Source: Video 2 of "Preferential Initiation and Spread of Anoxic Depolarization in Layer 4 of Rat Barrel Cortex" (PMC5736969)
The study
The authors use 400 µm thalamocortical slices of barrel cortex from 16–23-day-old Wistar rats, replace oxygen with nitrogen and glucose with sucrose (oxygen-glucose deprivation, OGD) to mimic ischemia, and study anoxic depolarization (AD), a collective depolarization of neurons, with field-potential recording and optical imaging.

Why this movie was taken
It is one of several example slices filmed during OGD to document AD across the cortical layers. No dye or fluorescent marker is used; the slice is transilluminated at 775 nm through a 4× objective. Left panel ("OIS"): optical intrinsic signal, the change in transmitted light relative to baseline; brighter means more light passes, which is associated with cell swelling. Right panel ("AD front"): the first derivative of that signal in false colour, showing where transmittance is changing at that moment. Labels between the panels mark layers L2/3, L4 and L5/6. The printed clock runs from 0 to 60 s; its zero relative to OGD onset is not stated. Playback is 5×; no scale bar is visible.

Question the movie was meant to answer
Where and when does transmittance change in the slice during OGD, and how does any change develop over space and time?

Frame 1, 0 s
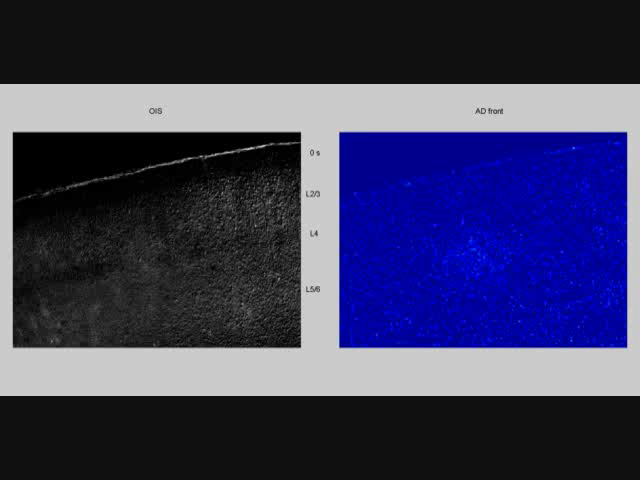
This is a living slab of rat barrel cortex cut with its layers intact, from the pial edge through L2/3 and L4 to L5/6. L4 neurons, clustered in barrels, normally receive thalamic input and pass it to L2/3 and deeper layers, while astrocytes clear the potassium and glutamate that firing releases. All of this depends on ATP, chiefly to run the Na⁺/K⁺-ATPase. OGD stops ATP production, and in other work the pumps eventually fall behind, extracellular potassium and glutamate rise, and neurons depolarize together. Sodium, chloride and water then enter, so cells and dendrites swell and scatter less light. The movie asks where that collapse starts and how it travels.

For now most of the cortex appears to be holding its ion gradients: transmittance is only faintly and unevenly above baseline, and its rate of change is low nearly everywhere. The exception is a small, weak patch of faster change at about the depth of L4, perhaps the first cells beginning to swell, though one frame cannot separate this from noise. The bright pial line probably reflects slight tissue movement at the edge rather than swelling. Because OGD onset is not marked, this may be a slice already minutes into energy failure.

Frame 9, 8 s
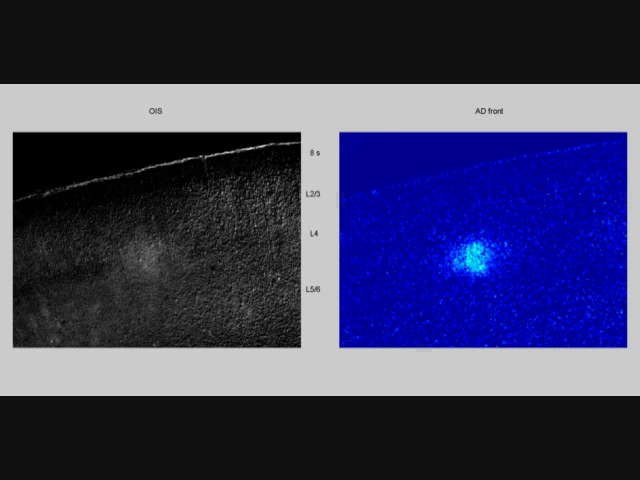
A small cluster of cells at L4 depth, measured down from the sloping pia, has now tipped into what is probably anoxic depolarization, while the surrounding cortex still holds. The weak patch in the first frame was real: it stayed in place and nearly constant for about 3 s, then from about 4 s its rate of change grew continuously, roughly doubling every 2 s, and the patch widened as it brightened. Transmittance itself is now rising at the same spot, as expected if these cells are taking up water.

A slow smoulder that turns into smooth, self-accelerating growth suggests positive feedback once a threshold is passed. Failing pumps probably let potassium, and perhaps glutamate, build up until depolarization drives further release and sodium entry faster than cells can clear them. L4 may tip first because its dense, active circuitry has high energy demand, though a local weakness in this slice could also explain one focus. Neighbouring L4 and the other layers show no comparable change, so this is ignition, with only the first hint of spread.

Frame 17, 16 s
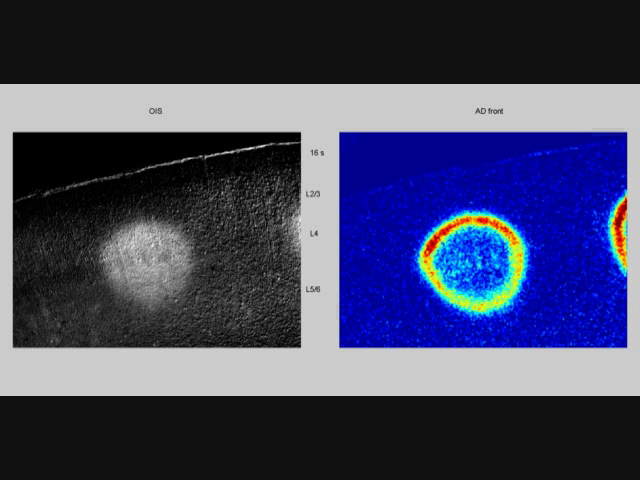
The depolarization has become a self-propagating wave. By 9 s the focus had hollowed into a ring of fast change, and by 16 s the ring is nearly three times as wide as the 8 s patch, reaching toward L2/3 and into L5/6. Cells at the rim are swelling now. Those behind it stay bright but change more slowly, so they have kept the water they gained, as expected if their pumps cannot restore the gradients. Potassium and glutamate released at the rim probably diffuse to neighbours already close to threshold and recruit them in turn.

The change is steepest on the pial side, while the deep edge is weaker and more diffuse despite advancing at least as far. Upper cells may swell faster, or deep tissue may scatter light differently.

From about 11–12 s a second site appears at the field's edge, at similar depth below the pia. Quiet cortex separates the two, so the first wave did not reach it; it is a separate focus or a front from outside. This favours L4 vulnerability over one local weak spot.

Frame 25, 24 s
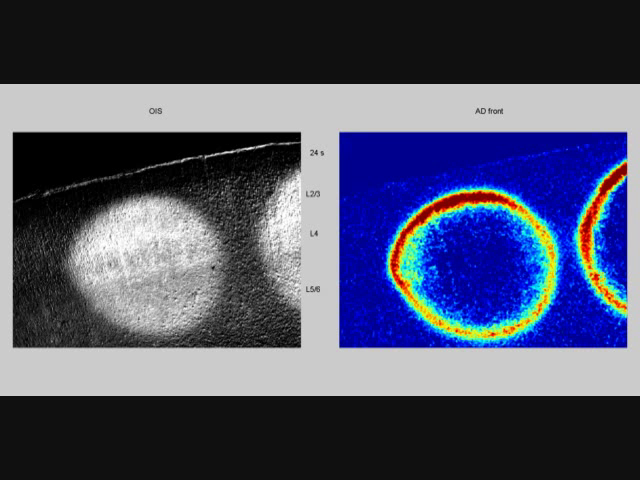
Both depolarization waves keep recruiting fresh cortex, and the quiet strip between them has narrowed to roughly a quarter of its width at 16 s. The first ring has widened by about half, with its upper rim now in upper L2/3 and its lower rim deep in L5/6. It advances in every direction, which favours short-range recruitment, probably by diffusing potassium and glutamate, over spread along particular axonal pathways. It is not uniform, however. Since 16 s the rim has moved about 30% less toward the pia than along the layers, and it has slowed by about a fifth along the layers and by nearly half toward L5/6. A ring would be expected to speed up as it flattens, so cortex farther from the focus, especially outside L4, is probably further from threshold. The second front moves along the layers about as fast as the first.

Layers also differ in their response. Behind the front, L4 cells kept swelling more slowly until about 19–22 s; by 24 s change is nearly absent at the core, but transmittance stays high, so swelling has probably reached a plateau. A boundary parallel to the pia, near the base of L4, now separates brighter upper cortex from dimmer L5/6. Dense upper-layer dendrites may swell more, although myelin and baseline scattering could mute the deep signal.

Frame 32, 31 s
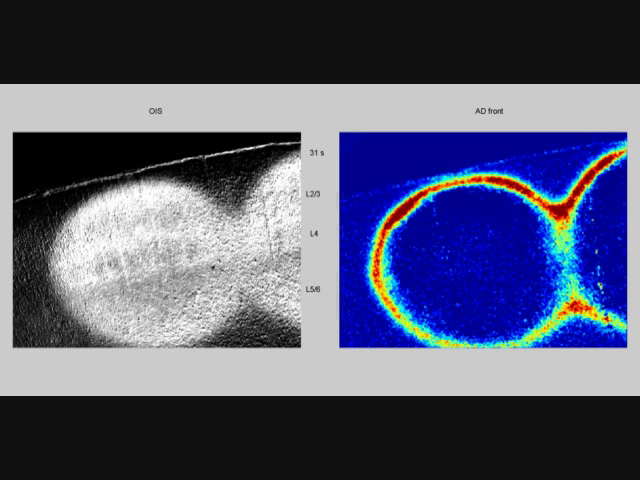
The two waves have met and are extinguishing each other. Their rims touched around L4 at 26 s and had fused by 27 s; by 31 s change along the contact line has fallen to about half its peak, and neither front has entered the other's territory. Cells on both sides have already lost their gradients, so there is probably nothing left to recruit. This is how an excitable wave behaves, and it argues against a passively spreading pulse.

At the ends of the contact line, in L2/3 and L5/6, the merged front still moves into polarized cortex. The steep change at these notches probably reflects cells receiving potassium and glutamate from two sides. The free flank has slowed to about two-thirds of its speed at 14–18 s, while the upper rim has nearly reached the pia.

Behind it, L4 now shows a clear row of dimmer, barrel-like patches separated by brighter strips. The patches levelled off about a tenth below the strips soon after the front passed and have lost only a few percent since, so the plateau holds. Barrel cores therefore probably swell less than the septa between them, or pass less of the extra light, rather than dimming after an equal peak.

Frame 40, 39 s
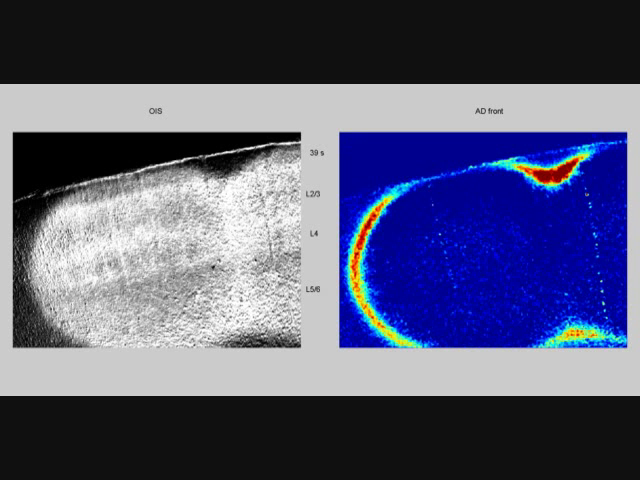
The wave is running out of polarized cortex and now survives only where unrecruited cells remain. Its upper rim reached the strip under the pia from about 31 s, and the rate of change there collapsed by 33–34 s. That strip brightened less than the cortex below, with fine radial streaks, and peaked around 36–37 s. This depth fits L1, where cell bodies are sparse and apical tufts and glia dominate, so depolarization probably arrives but swells the tissue less. Optical effects near the cut edge could also contribute.

The contact line fell silent by about 35 s and has not reignited, consistent with cells that cannot repolarize without ATP. The upper notch advanced faster than the free flank, as expected where two fronts converge, and only a small dark wedge remains below the pia. Its deep counterpart is weaker and closing too. The free flank keeps a steady, slower pace along the layers.

L2/3 behind the first front has begun to lose transmittance, about a tenth from its peak, while L4 around the first focus has barely changed. In other work, dendritic beading scatters light and lowers transmittance in swollen tissue (PMC3137632), so beading of L2/3 dendrites is one possible cause. The collision zone looks brighter than the earliest cortex mainly because it rose to a higher peak.

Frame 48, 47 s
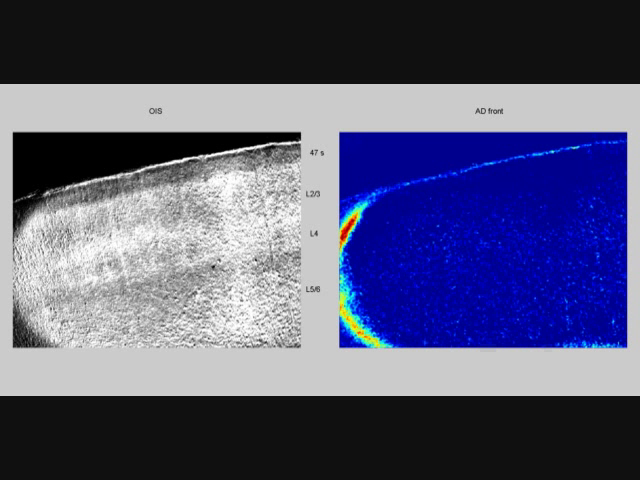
The wave has now consumed nearly all the cortex in view. The wedge under the pia, the last polarized pocket there, was recruited from below and both sides: it shrank steadily, was a thin lens by 44 s, a sliver by 45 s and silent by 47 s. Change stayed steep until the pocket nearly closed, so superficial tissue does join the wave. Yet it settled into the same dim strip seen elsewhere under the pia. Where the first wave crossed it, that strip has lost about a quarter of its brightness since 39 s, and upper L2/3 has also kept dimming, while L4 hardly changes. Presumed L1 therefore gives a smaller and much briefer optical response, with a decline after its peak that probably reflects extra light scattering, perhaps from beading tufts.

The free flank is leaving the field, not failing. It reached the edge around L4 and lower L2/3 by about 44–45 s, leaving separate arcs above and in L5/6, as expected of a rounded front launched from mid-depth. The deep notch is also closing or passing out of view. No depolarized tissue reignites, consistent with cells that still cannot restore their gradients.

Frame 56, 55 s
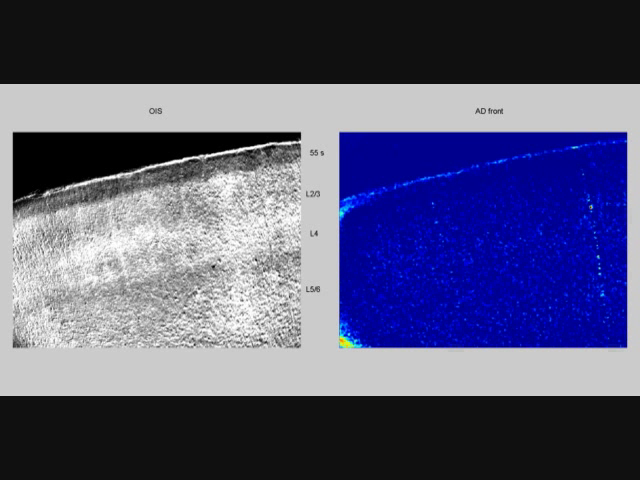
The last polarized cortex in view is being recruited, about 48 s after the first L4 cells tipped. The two arcs of the free flank keep moving outward and leave the field. The upper one shrinks toward the pia and fades from about 51 s to a faint trace by 55 s, while the L5/6 arc is still steep in the deep corner. The dark, unswollen margins there brighten as each arc crosses them.

The upper arc fades on reaching the strip under the pia, and that strip now runs dim to the edge of view. Presumed L1 does respond wherever the wave reaches it: most of the strip brightens for about 5 s and then darkens, and over the first wave's territory it is now at little more than half its peak. A weak, short-lived response is therefore a property of the layer, not of one site. The last activity at the deep notch has also gone.

Below the strip, upper L2/3 keeps dimming slowly, but L4 stays bright with its barrel-like patches. The superficial fall could reflect dendritic beading or loss of some water; nothing here shows that cells are repolarizing, and no second wave appears, as expected while the pumps lack ATP. The dotted line across the layers flickers in place without spreading, so it is probably an imaging artefact.

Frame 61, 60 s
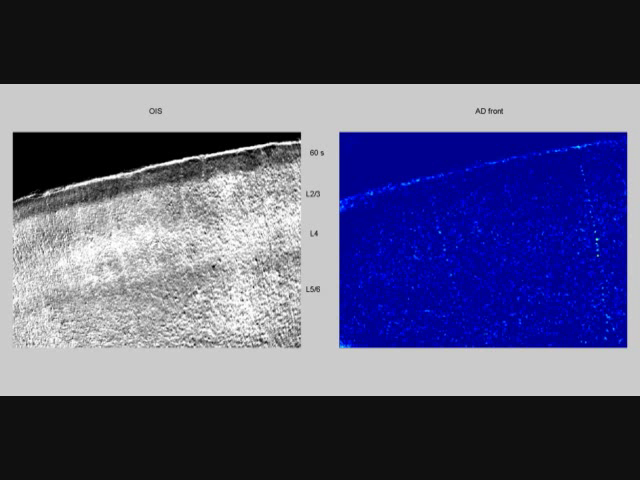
The depolarization has finished crossing the cortex in view, and most of the tissue has settled into a swollen, presumably depolarized state. The last recruiting cells, deep in L5/6, fell silent as their arc shrank through 58 s to a bare trace at 60 s. It was still steep at 55–57 s, so the wave probably moved on beyond the field and did not fail. The upper remnant at the pia also faded.

Almost no cortex is still changing quickly, but the layers have ended differently. L4 has kept nearly all its gain in transmittance and L5/6 most of it, as expected if cells hold their water while the pumps lack ATP. Upper L2/3 has lost about a fifth of its peak brightness, and presumed L1 about half where the first wave crossed it. That graded, superficial decline fits light scattering from beaded apical dendrites and tufts, though water loss or tissue movement could contribute. A small patch at the pia at 59 s vanished within a second without spreading, so it is not a new wave.

Whether these cells could still repolarize if oxygen and glucose returned is not tested here. In similar slices, nearly half of L4 neurons kept their membrane potential when reperfusion began within 10 min of the wave (PMC7643106).

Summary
Cortical neurons need ATP to run the Na⁺/K⁺-ATPase. Without oxygen and glucose the pumps fail; in other work, potassium and glutamate then accumulate until neurons depolarize together and take up water. Here a weak patch of change at L4 depth persisted from 0 s and, from about 4 s, grew continuously, roughly doubling in rate every 2 s. By 9 s it had become a ring, whose rim marks cells swelling at that moment. A second front appeared at the field's edge, also at L4 depth, at 11–12 s. The first ring crossed all layers but slowed to about two-thirds of its early speed along the layers, and moved more slowly toward the pia and, later, into L5/6. The fronts touched at 26 s, fused by 27 s and extinguished each other by about 35 s. The last pocket under the pia closed by 47 s, and the L5/6 arc left the field by 60 s. L4 stayed bright, so its cells probably remained swollen, while L2/3 and especially the strip under the pia dimmed after their peak. Nothing showed repolarization.

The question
Transmittance first rises locally at L4 depth, then spreads as a narrow front through L2/3 and L5/6 until nearly the whole field has changed. The movie answers this clearly for this slice: 0–8 s show ignition, 16 and 24 s expansion, 26–35 s collision, and 47–60 s completion. The cause is answered only partly. Light transmission reports swelling indirectly and does not measure voltage, so depolarization is inferred. L4 vulnerability is suggested by one visible focus and a second front whose origin lies out of view; later work in similar slices describes a tropism of the wave for L4 and links it to high metabolic demand (PMC7643106). The delay from OGD onset and the absolute speed cannot be read, because onset and scale are missing.

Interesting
First, the fronts spread in all directions, then annihilate, which suggests diffusion-driven recruitment with refractory tissue behind. From 16 to 24 s the first front covered about 30% less distance toward the pia than along the layers, and it slowed as it grew, so cortex away from the focus, especially outside L4, may be further from threshold. I am confident of the pattern, less so of the messenger. Potassium and glutamate sensors, with glutamate receptor blockers, could test it.

Second, L4 shows dimmer, barrel-like patches behind the front. They levelled off about a tenth below the strips between them and then mostly lost only a few percent, so barrel cores probably swell less, or pass less of the extra light, rather than dimming after an equal peak. I am fairly sure of the pattern and unsure of the cause. Cytochrome oxidase staining and two-photon imaging of labelled dendrites would help.

Third, the strip under the pia, probably L1, brightens for about 5 s and then falls, losing about half its peak brightness where the first wave crossed it; upper L2/3 loses about a fifth and L4 almost nothing. The same superficial rise and fall appears in three other slices of the study. Beading of apical dendrites, which lowers transmittance in swollen tissue (PMC3137632), is a candidate; water loss, movement and edge optics are alternatives. I am confident of the decline, not of its cause. Laminar voltage recording and imaging of tufts and astrocytes could separate these possibilities.

